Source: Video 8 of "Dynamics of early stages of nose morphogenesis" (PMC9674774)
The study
The author films living chicken embryos by time-lapse microscopy, from the flat blastodisc to nasal pit formation, and follows tissue movements to ask how the eye and nose territories take shape and position.

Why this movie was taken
It is part of the description of the early head and presumptive eye region, before the nasal pit appears. The text groups it with videos of about stages HH9-12. Early embryos were removed from the egg, rinsed and filmed in a flat Petri dish. It is a single panel in ordinary white light, greyscale, with no stain or fluorescence (a double slit enhances contrast), at 4X. No treatment is described. Stated duration is 12 h; with 36 frames that would be about 20 min per frame if evenly spaced, but no clock is printed. Scale bar 250 µm. Anterior is probably at the top, but this is not labelled.

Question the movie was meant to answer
How, if at all, does the shape of the head and presumptive eye region change over this period?

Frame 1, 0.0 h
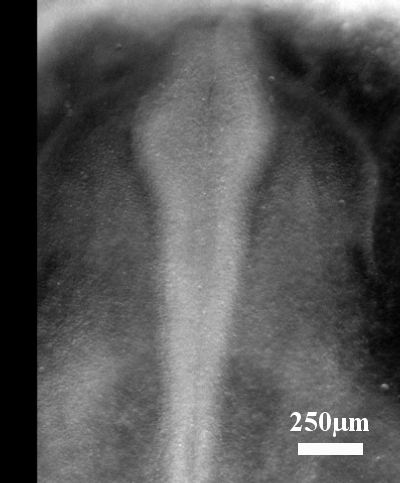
The forebrain of this living chick embryo has begun to widen into the presumptive eye region, but it does not yet have distinct, stalked optic vesicles. The pale axial structure is the neural tube and its folds, a thick pseudostratified epithelium that stands out from the thinner flanking tissue, probably surface ectoderm over head mesenchyme. Assuming anterior is up, the forebrain is about 540 µm across at its shoulders. The neural axis tapers through the presumptive midbrain to roughly 200 µm toward the hindbrain, so regional differences in width already exist. A fine dark midline in the forebrain probably marks the groove or seam where the folds meet; this view cannot show whether they have fused.

In chick embryos generally, folds close by bending and apposition, while eye-field cells move outward and the forebrain walls evaginate into optic vesicles. These approach the surface ectoderm, where lens placodes later form; the olfactory placodes arise from ectoderm farther forward. No nasal pit is visible here.

The shoulders slope smoothly into the narrower brain behind, consistent with early evagination around HH9. The movie tests whether they grow outward, constrict at their base or shift along the axis. Without labels, it will show tissue shape rather than cell fate.

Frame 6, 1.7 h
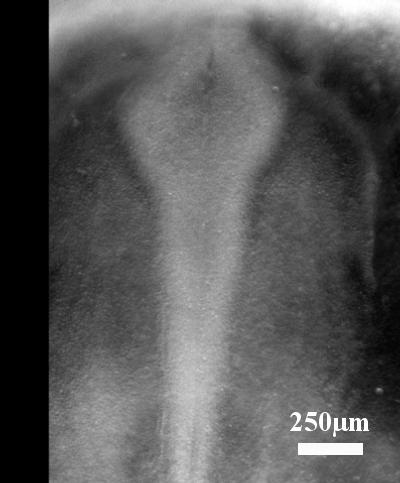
The forebrain walls are pushing outward on both sides, the first clear step from a widened brain toward paired optic vesicles. The forebrain grows from about 540 to 630 µm across, mostly in the second half of the interval, while the midbrain behind stays near 300 µm. The growth is therefore regional rather than general swelling. The shoulders now meet the midbrain at a sharper angle, but no stalk has pinched in.

In chick and other vertebrates, evagination combines outward movement and reshaping of eye-field cells with some proliferation. Lumen pressure or flattening of the head could also contribute; this view cannot separate them.

The dark midline mark broadens and ends up roughly 100 µm nearer the anterior tip. It may be a deepening groove or the closing anterior neuropore, though fusion is still not resolved.

Beside the hindbrain, a pale flanking patch shifts tailward relative to the brain, possibly as the underlying foregut lengthens and its portal retreats.

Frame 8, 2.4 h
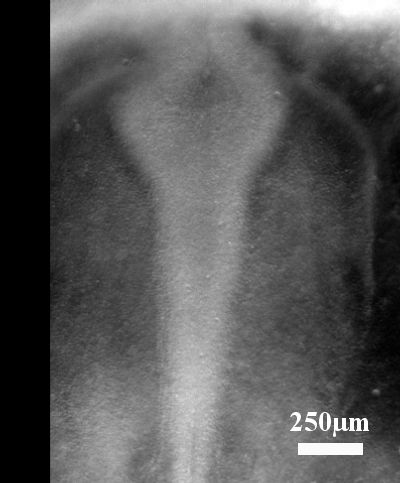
The optic evagination continues: the forebrain walls push out a further 50 µm or so, to about 670 µm across, at roughly the same pace as before or slightly faster. The midbrain widens much less, so growth remains concentrated in the eye-forming region. The shoulders also become more squared and lie slightly farther forward, while the flank behind them hollows more clearly. This favours directed outward reshaping of the walls over uniform inflation, but no stalk has formed, and head flattening could still add to the width.

At the forebrain midline, the sharp slit softens in the first half of the interval and by 2.4 h is mostly a diffuse dark patch. The folds may be coming together near the anterior neuropore, leaving a broader hollow beneath, but a focus change could look similar, so fusion remains unproven.

The pale patch beside the hindbrain retreats slightly farther tailward, and a thin lateral fold edge can be traced farther back. Both are compatible with the head continuing to lift and lengthen over the foregut.

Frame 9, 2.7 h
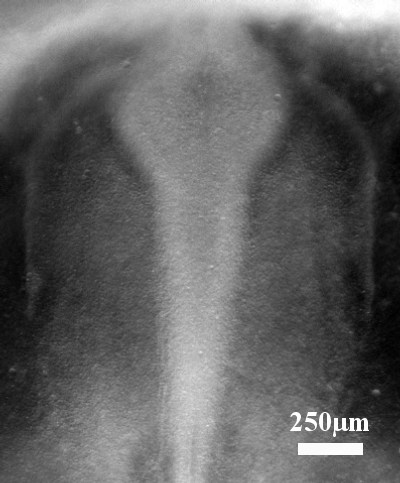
The optic evagination changes only slightly in these 20 minutes. The forebrain stays about 670 to 680 µm across, any gain being within measurement scatter, while its shoulders look rounder and the walls behind them turn in a little more sharply toward the midbrain. This is what early optic vesicles would look like as the bulge becomes distinct from the brain behind it, but no stalk has formed. The picture also becomes a little brighter and sharper here, so so small a change in outline is weak evidence of reshaping.

The dark forebrain midline patch fades slightly. That fits folds continuing to meet over a hollow, but focus could also explain it, and closure remains unproven.

The field now takes in the opposite flank, so the second lateral fold edge is newly visible, not newly formed. The two edges lie about 1.3 mm apart, nearly equidistant from the brain, and fade at a similar level. If they are the lateral folds of the head, the brain is widening symmetrically inside a much broader sheet of tissue; their position at one moment does not show whether the head is lifting.

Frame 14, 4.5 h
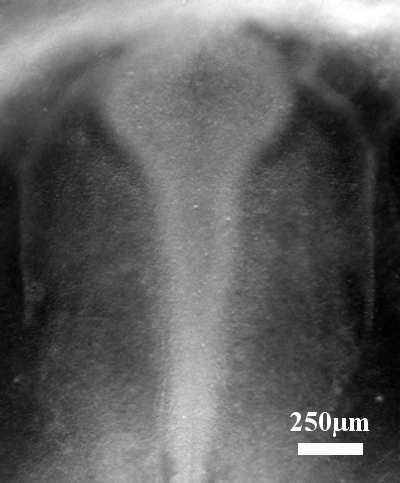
A granular band of tissue begins to leave the sides of the midbrain and hindbrain while the optic evagination goes on. The band first separates from the neural wall at about 3 h, near the hindbrain, and by 4.5 h its edge lies roughly 60-100 µm out on both sides. Chick midbrain crest cells are newly migratory at about 6-8 somites [PMC3439457], so this is probably cranial neural crest emerging beneath the ectoderm. No marker identifies it, and head mesenchyme could look similar.

The forebrain walls push out from about 680 to 730 µm across, mostly before about 3.8 h, then almost stall. The midbrain slims slightly, from roughly 350 to 310 µm, probably as its walls converge and the tissue elongates; departing crest could also trim its pale border. The neck is still a smooth slope, not an optic stalk.

The lateral fold edges stay about 1.3 mm apart, so flattening of the whole head is now a weaker explanation. The widest part of the forebrain moves forward about 50 µm while specks in the flanks drift slightly tailward, so the brain slides or reshapes relative to its covering.

A thin dark line is again visible at the forebrain midline, so the earlier fading was weak evidence for closure; a groove or seam evidently persists.

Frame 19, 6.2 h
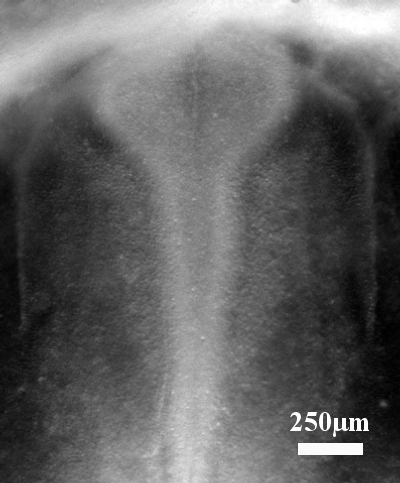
The granular sheet keeps spreading away from the midbrain and hindbrain. Its outer edge advances on both sides, by about 95 µm on average, or some 55 µm per hour, while the surface grain in the flank ahead of it shifts by less than about 40 µm. An edge crossing nearly still tissue fits cells migrating as a sheet, probably cranial neural crest beneath the ectoderm, better than tissue stretched outward. The sheet also looks coarser and reaches closer behind the vesicles, though nothing labels its cells.

The optic evagination continues slowly: the forebrain walls push out from about 735 to 780 µm across, fastest in the first 20 minutes and then at a gentle pace. The midbrain stays near 300 µm and the lateral folds near 1.3 mm apart, so the growth is still confined to the eye region. The vesicle shoulders become more angular and meet the midbrain across a shorter, better-marked neck, though no stalk has formed. Eye-field cells are probably still moving into the bulging walls.

The forebrain midline sharpens from about 5.5 h into a fine pale ridge edged by dark lines and traceable farther back. It resembles a seam between apposed folds, but a narrow groove or better focus could look alike.

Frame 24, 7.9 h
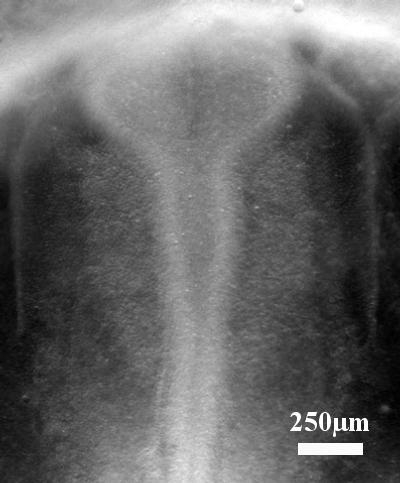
The granular sheet continues outward beside the midbrain and hindbrain. Its edge advances by roughly 65 µm on average, unevenly: up to about 115 µm at some levels but as little as 25 µm on one side near the vesicle. The edge also looks sharper at 7.9 h, when the focus of the flanks improves, so the crispness itself need not be biological. A steady advance on both sides supports crest migration, though mesenchyme remains possible without a label.

The optic evagination continues steadily: the forebrain walls push out from about 780 to 850 µm across, while the lateral folds separate by only a few percent. The widest level moves roughly 40 µm forward and the rear walls of the vesicles swing more nearly crosswise, so they meet the midbrain at a tighter corner. Continued outward movement and reshaping of the eye-field epithelium would explain this better than whole-head flattening. There is still no optic stalk.

The midbrain has stopped slimming. A faint darker core has been present between its pale walls since the start; it now darkens and its tapered end reaches about 100 µm farther toward the hindbrain. This is probably the lumen opening or its roof thinning as the midbrain vesicle begins to form, though focus contributes.

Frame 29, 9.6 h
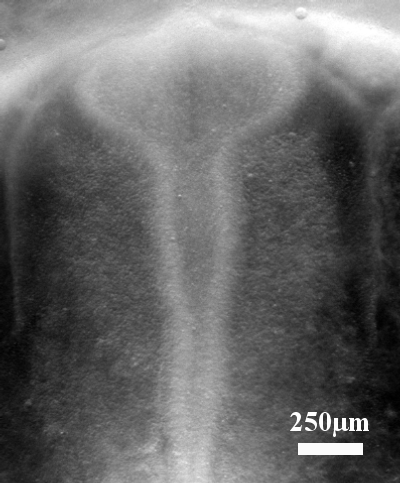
The granular sheet spreads outward faster again. Its outer edge advances about 70-120 µm on both sides, beside midbrain and hindbrain alike, while the lateral folds separate by only about 30 µm and the midbrain wall moves little. Its front edge becomes crisp, leaving a darker gap behind the vesicle. The pace, roughly 55 µm per hour, is plausible for chick cranial neural crest moving toward the flank beneath the ectoderm. The grain within the sheet also seems to shift outward and slightly forward, more slowly than the edge, while grain in the flank ahead stays nearly still. Passive carriage by stretching tissue is therefore less likely, though no label identifies the cells.

The optic evagination continues, from about 850 to 890 µm across, and the rear vesicle walls turn more crosswise into the midbrain. The neck is clearer, but there is still no optic stalk.

The midbrain swells by roughly 30 µm, and its darker core widens between the pale walls, tapering to a sharper point near the hindbrain. This strengthens the case for an opening lumen, possibly driven by fluid pressure and wall reshaping.

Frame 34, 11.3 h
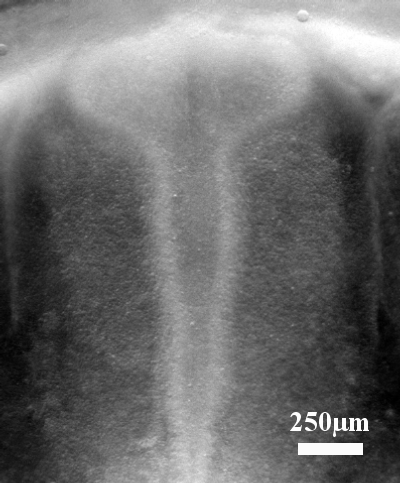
The brain lumen, or the thin roof over it, is now opening tailward. At 9.6 h the darker core ended in a point near the hindbrain. From about 10.6 h it becomes blunter, and a narrower, paler channel continues behind it between two distinct walls, taking the opening roughly 300 µm farther back. The midbrain widens from roughly 330 to 370 µm; the tube around the channel also widens, by about 50 µm in places, but stays narrower. The step between the wide core and narrow channel may be an early midbrain-hindbrain constriction. In chick, lumen pressure later thins the crest-bearing roof of the hindbrain [PMC7618324]; an early phase of that and wall reshaping could both act here. Focus may sharpen the channel.

The optic evagination continues, from about 890 to 940 µm across, with the lateral folds almost fixed. The vesicles look squarer at their outer corners, but their necks remain broad and unstalked.

The granular sheet slows beside the midbrain, where its outer edge gains about 25-75 µm, but still advances up to about 110 µm beside the hindbrain. Its front outer corner fills in by roughly 50 µm toward the vesicle. In chick, crest and paraxial mesoderm both invade the space around the optic vesicle [PMC3628928], so either could be arriving here.

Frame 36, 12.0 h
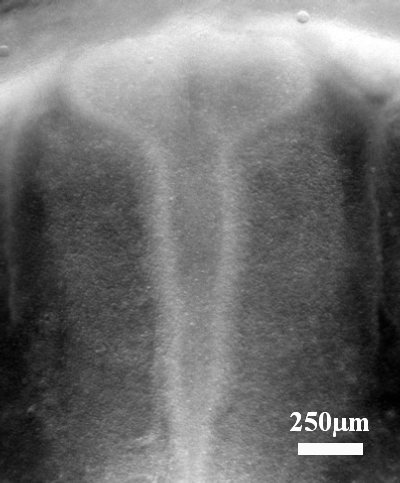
The hindbrain channel is opening while the optic evagination continues slowly. Behind the midbrain, the pale walls draw apart a little and the channel between them deepens and broadens, narrowing again farther tailward. The step between the dark midbrain core and this channel persists, although its edge looks softer in the final frame, which is slightly blurred throughout. An early midbrain-hindbrain constriction therefore remains possible but unproven.

The forebrain reaches about 960 µm across, only some 20 µm more, while the midbrain and lateral folds barely move. The granular sheet holds its outer edge about 130 µm short of the lateral folds, so its advance has all but stopped, at least for these 40 minutes.

Over the whole movie the forebrain widens by nearly 80%, far more than the brain behind or the distance between the folds. Regional evagination of the eye-forming walls therefore explains the new head shape best. The granular sheet has meanwhile spread some 400 µm from each side of the brain, most likely by crest migration. The vesicles remain broadly joined to the brain, without optic stalks, and no nasal pit is visible.

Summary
The chick forebrain turns from a slightly widened tube into paired, broadly based optic vesicles. Its walls move outward from about 540 µm across at 0.0 h to 670 µm by 2.4 h, then at about half that pace to 780 µm at 6.2 h, 890 µm at 9.6 h and 960 µm at 12.0 h. Evagination of the eye-field epithelium best explains this, because the midbrain and the spacing of the lateral folds change far less.

A granular sheet leaves the sides of the midbrain and hindbrain from about 3 h. It spreads outward on both sides at roughly 50 µm per hour, some 400 µm in all, slows after about 10 h and nearly stops by 12.0 h. It is probably cranial neural crest, though unlabelled.

The brain behind slims slightly until about 4.5 h, consistent with convergence and elongation. The midbrain's faint dark core strengthens from about 6 h. It ends in a point near the hindbrain at 9.6 h, then extends tailward as a channel by 11.3 h, probably an opening lumen or a thinning roof. A midline seam persists in the forebrain, so the movie does not settle when the folds fuse.

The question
The shape of the head changes clearly, and the change is regional. The presumptive eye region widens by nearly 80%, its broadest level moves forward, and its rear walls swing from a gentle slope (0.0 h) to nearly crosswise (9.6 and 12.0 h). The 2.4 and 6.2 h frames show the intermediate shapes.

The movie answers the question of outline clearly but explains it only partly. A single dorsal view cannot measure depth or separate cell movement, proliferation, lumen pressure and bending of the head. No marker bounds the eye field, and the bright front margin blurs the anterior tip. No stalk, lens placode or nasal pit can be identified.

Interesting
The forebrain seems to shorten from tip to neck, from very roughly 650 to 450 µm, as it widens. Its tissue could be redistributing sideways, or the head could be bending downward. I am moderately sure of the projected shortening and unsure of the cause. Side views or light-sheet imaging with tracked nuclei would separate these.

The dark core extends tailward by roughly 300 µm between 9.6 and 11.3 h, and the hindbrain around it widens by about 50 µm. In chick, lumen pressure later thins the hindbrain roof, which neural crest has made deformable [PMC7618324]; here the opening follows the sheet's departure, so the two could be linked. I am fairly sure of the pattern, less so that it is lumen, since focus could contribute. Dye in the lumen, optical sections and draining the fluid would test this.

The granular sheet crosses flank tissue that hardly moves, which argues against passive stretching, and stalls about 130 µm short of the lateral folds. Another embryo filmed in the same study shows a similar spreading sheet. Crest could be meeting a boundary or turning toward the eye. My confidence in crest is moderate to high. HNK-1 or SOX10 staining and cell tracking after dorsal neural tube labelling would test it.

